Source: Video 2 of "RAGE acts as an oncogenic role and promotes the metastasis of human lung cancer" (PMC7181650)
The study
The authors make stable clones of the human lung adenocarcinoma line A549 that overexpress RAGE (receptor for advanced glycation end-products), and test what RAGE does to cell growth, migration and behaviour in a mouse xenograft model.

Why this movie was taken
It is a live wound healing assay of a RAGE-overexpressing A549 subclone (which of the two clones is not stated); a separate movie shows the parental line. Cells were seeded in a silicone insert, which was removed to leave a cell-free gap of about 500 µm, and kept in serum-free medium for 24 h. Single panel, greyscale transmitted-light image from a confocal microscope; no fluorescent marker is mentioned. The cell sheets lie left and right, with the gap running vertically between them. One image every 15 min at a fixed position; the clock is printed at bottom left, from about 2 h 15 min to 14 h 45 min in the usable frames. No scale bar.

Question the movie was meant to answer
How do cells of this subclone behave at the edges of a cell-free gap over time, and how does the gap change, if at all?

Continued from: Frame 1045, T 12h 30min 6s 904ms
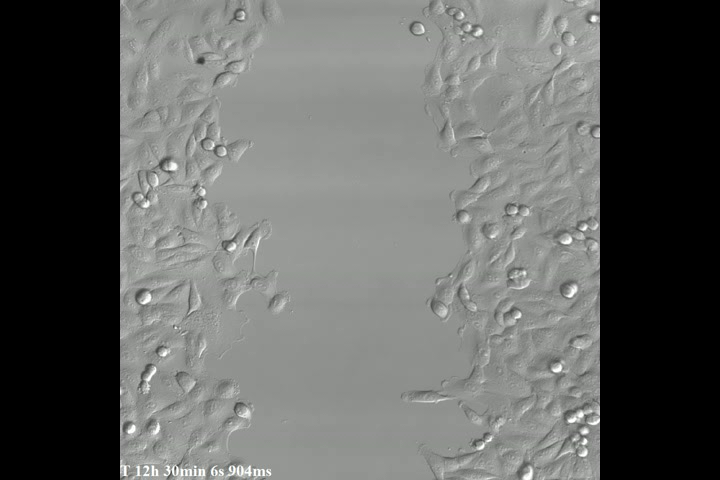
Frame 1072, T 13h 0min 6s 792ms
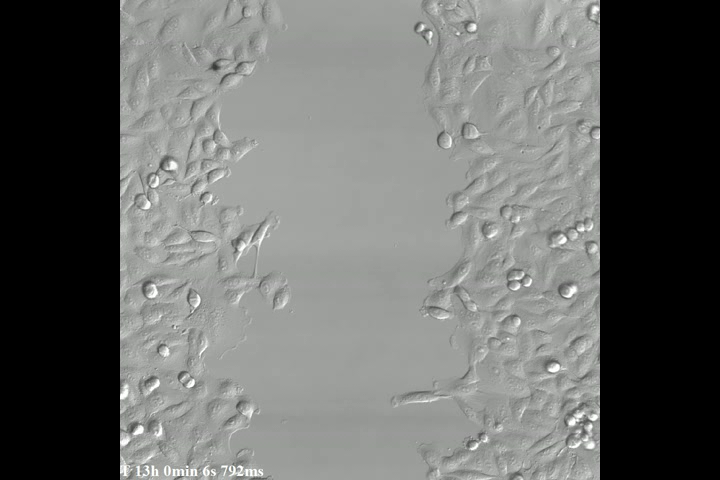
Mitosis accounts for the isolated leader's stop: the topmost right-hand sphere, still single at 12 h 45 min, is two bodies by 13 h, one of them irregular, probably through cortical blebbing. Deeper in the lower left sheet, a wedge-shaped cell rounds and shows a midline by 12 h 45 min, probably its metaphase plate, then splits by 13 h; a spindle cell above it now rounds with a similar line. The right-hand cell rounding beneath the lobed mass is a smooth oval by 12 h 45 min and probably two round daughters by 13 h. The mass itself smooths but stays one bilobed body, so it and its neighbour look like separate cells, although a multipolar division cannot be excluded. Two star-shaped cells at the upper right front round up, still single, surrendering protrusion there.

Retained adhesion still serves the left mesh: the follower moves outward and now abuts the outermost cell while the link behind it stretches. On the right, the lower process advances by a fraction of its length, still attached, and mid-margin cells turn ruffled ends outward. Both fronts advance, the left more, and the gap is now only a little over half its first visible width.

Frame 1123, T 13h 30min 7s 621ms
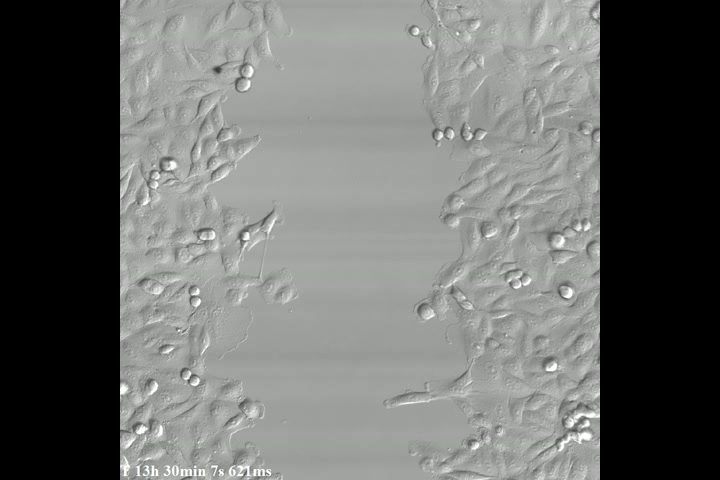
Mitosis resolves at one part of the front and begins at others. At the upper right, the inner of the two rounded border cells divides by 13 h 15 min and the outer by 13 h 30 min, confirming that their rounding was mitotic. The four round daughters lie in a row pointing into the gap, but have not yet spread forward. On the left, the spindle cell with the midline splits by 13 h 15 min, supporting the metaphase-plate reading. Two adjoining upper left border cells and a mid-right border cell now become smooth spheres, still single, so mitotic entry is likely but unproven.

The topmost right daughters begin to regain grip: one gains a thin lamella and the other loses its irregular outline. In the left mesh, the outermost cells edge outward while their link to the cell above draws into a straight strand, probably under tension. The lower right process and bottom border cell extend modestly. Division and advance proceed side by side: while these cells round and split, most of both margins still moves forward, and the gap reaches about half its first visible width.

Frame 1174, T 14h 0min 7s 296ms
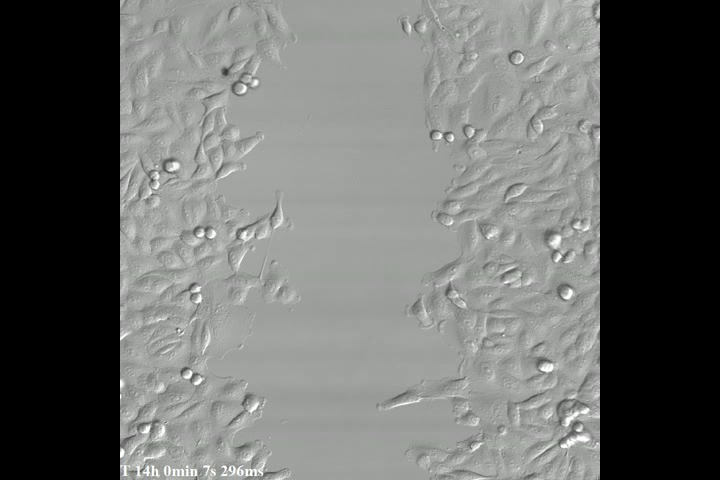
Border cells regain grip on the right while mitosis keeps going on both sides. The mid-right border sphere that I thought was probably entering mitosis flattens from 13 h 45 min and by 14 h is angular and ruffled, with no sign of division, so its rounding was more likely contractile. Of the two adjoining upper left spheres, one divides by 13 h 45 min and the other stays single.

Behind the fronts, a smooth elongated left-hand cell splits by 13 h 45 min. A flat cell deep in the right sheet rounds by then and is two by 14 h, and a new sphere higher up shows a probable metaphase plate.

Daughters re-spread at different rates: the topmost right pair moves slightly outward, and the innermost of the four upper right daughters flattens while the outer pair stays round, perhaps because its division finished later. The left mesh's strand persists, still apparently under tension, as the cell above it narrows. The lower right process gains roughly 10 µm, if the first gap width was 500 µm. Both fronts advance about equally along most of their length, and the gap falls just below half its first visible width.

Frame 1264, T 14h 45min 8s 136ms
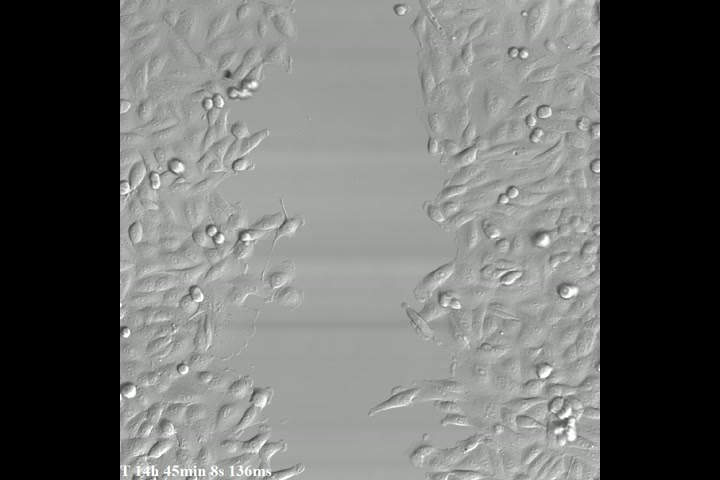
Mitosis continues to the end of the usable record while both fronts keep closing, at about 27 µm per hour together if the first gap width was 500 µm. The upper right sphere is two cells by 14 h 15 min, supporting its metaphase-plate reading. A spindle cell behind that front rounds and splits by 14 h 30 min, the remaining upper left border sphere apparently divides by then, and a star-shaped upper left cell rounds and is two by 14 h 45 min. The outer pair of the four upper right daughters now flattens into the margin, so its delay was temporary.

In the left mesh, the cell above the strand swings from a pointed shape along the edge to a ruffled end facing outward while staying tethered, probably by relocating Rac activity. On the right, one mid-margin cell extends outward, but its neighbour narrows obliquely along the edge. The lower process gains slightly. The topmost daughters part: one joins the margin, while the other sits round and apparently isolated.

After 12.5 h of proliferation and mostly attached migration, uneven from cell to cell but steady for the sheets, the gap is about 40 to 45% of its first visible width and not closed. RAGE's contribution cannot be read from this field alone.

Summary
Two RAGE-overexpressing A549 sheets enter the gap by attached, collective migration while continuing to divide without serum. Free-edge cells extend ruffled lamellipodia, probably Rac-driven, and grip the substrate. Retained contacts link them to followers, while contraction and mitotic rounding repeatedly interrupt single cells. The fronts were fairly straight at 2 h 15 min and became uneven by 4–6 h as leaders protruded, switched direction and retracted.

By 5 h 45 min divisions were frequent. One left leader rounded by 7 h, divided by 7 h 15 min and protruded again within about an hour of rounding. By 8 h the left mesh's outermost cell hung on a thread that never clearly broke; from about 10 h, followers spread along it. A lower right cell translocated outward with its follower. The topmost right leader rounded at 12 h 30 min and divided by 13 h.

These interruptions did not stop the sheets. In every interval between notes, most of the gap's length narrowed and only a small part widened, with both fronts contributing.

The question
The movie largely answers it. Border cells ruffle, stretch, retract, divide and re-spread, mostly attached to neighbours; few move out alone. The gap narrows from both sides to about 85% of its first visible width at 6 h 15 min, 72% at 9 h, 55–57% at 12 h 15 min and 40–45% at 14 h 45 min, without closing. If the first width was near 500 µm, each front averaged roughly 11–12 µm per hour. Closure quickened modestly, from about 20 to 25–28 µm per hour for both fronts together after 9 h.

In the separate parental movie, measured the same way, the gap was still about 64–68% of its first width at 13 h 30 min, against 48–50% here, and its narrowing did not quicken. This RAGE field therefore closed faster, but one field per line, different starting gaps and one unidentified clone cannot establish RAGE as the cause. The movie also cannot separate division from migration or show the gap at 24 h.

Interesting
1. *Mitosis interrupts leaders, not the front.* I am confident that leaders round and divide (7 h to 7 h 15 min; 12 h 30 min to 13 h), yet the gap kept narrowing throughout. Rounding alone is not proof of mitosis: a mid-right border cell rounded twice, by 12 h and at 13 h 30 min, and re-spread undivided each time. Test: track fronts with a nuclear reporter, with and without a cell-cycle blocker, in both lines.

2. *The sheets move behind their borders.* Texture inside both sheets drifts toward the gap, by roughly half the distance the fronts travel, and a dark speck apparently riding on left-hand cells moves the same way. Specks on bare substrate stay put. Followers therefore advance too, rather than only border cells stretching. Drift inside the parental sheets was about a third as fast, in one field each. Test: nuclear tracking or velocimetry in replicate fields, with E-cadherin blockade.

3. *A very broad, flat left border cell.* At 9 h 15 min to 14 h 45 min it holds a wide, thin lamella while neighbours round. It could be polyploid, senescent or unusually adhesive, but it may be several overlapping cells, so confidence is low. Test: membrane and DNA labelling, senescence-associated β-galactosidase and paxillin staining.

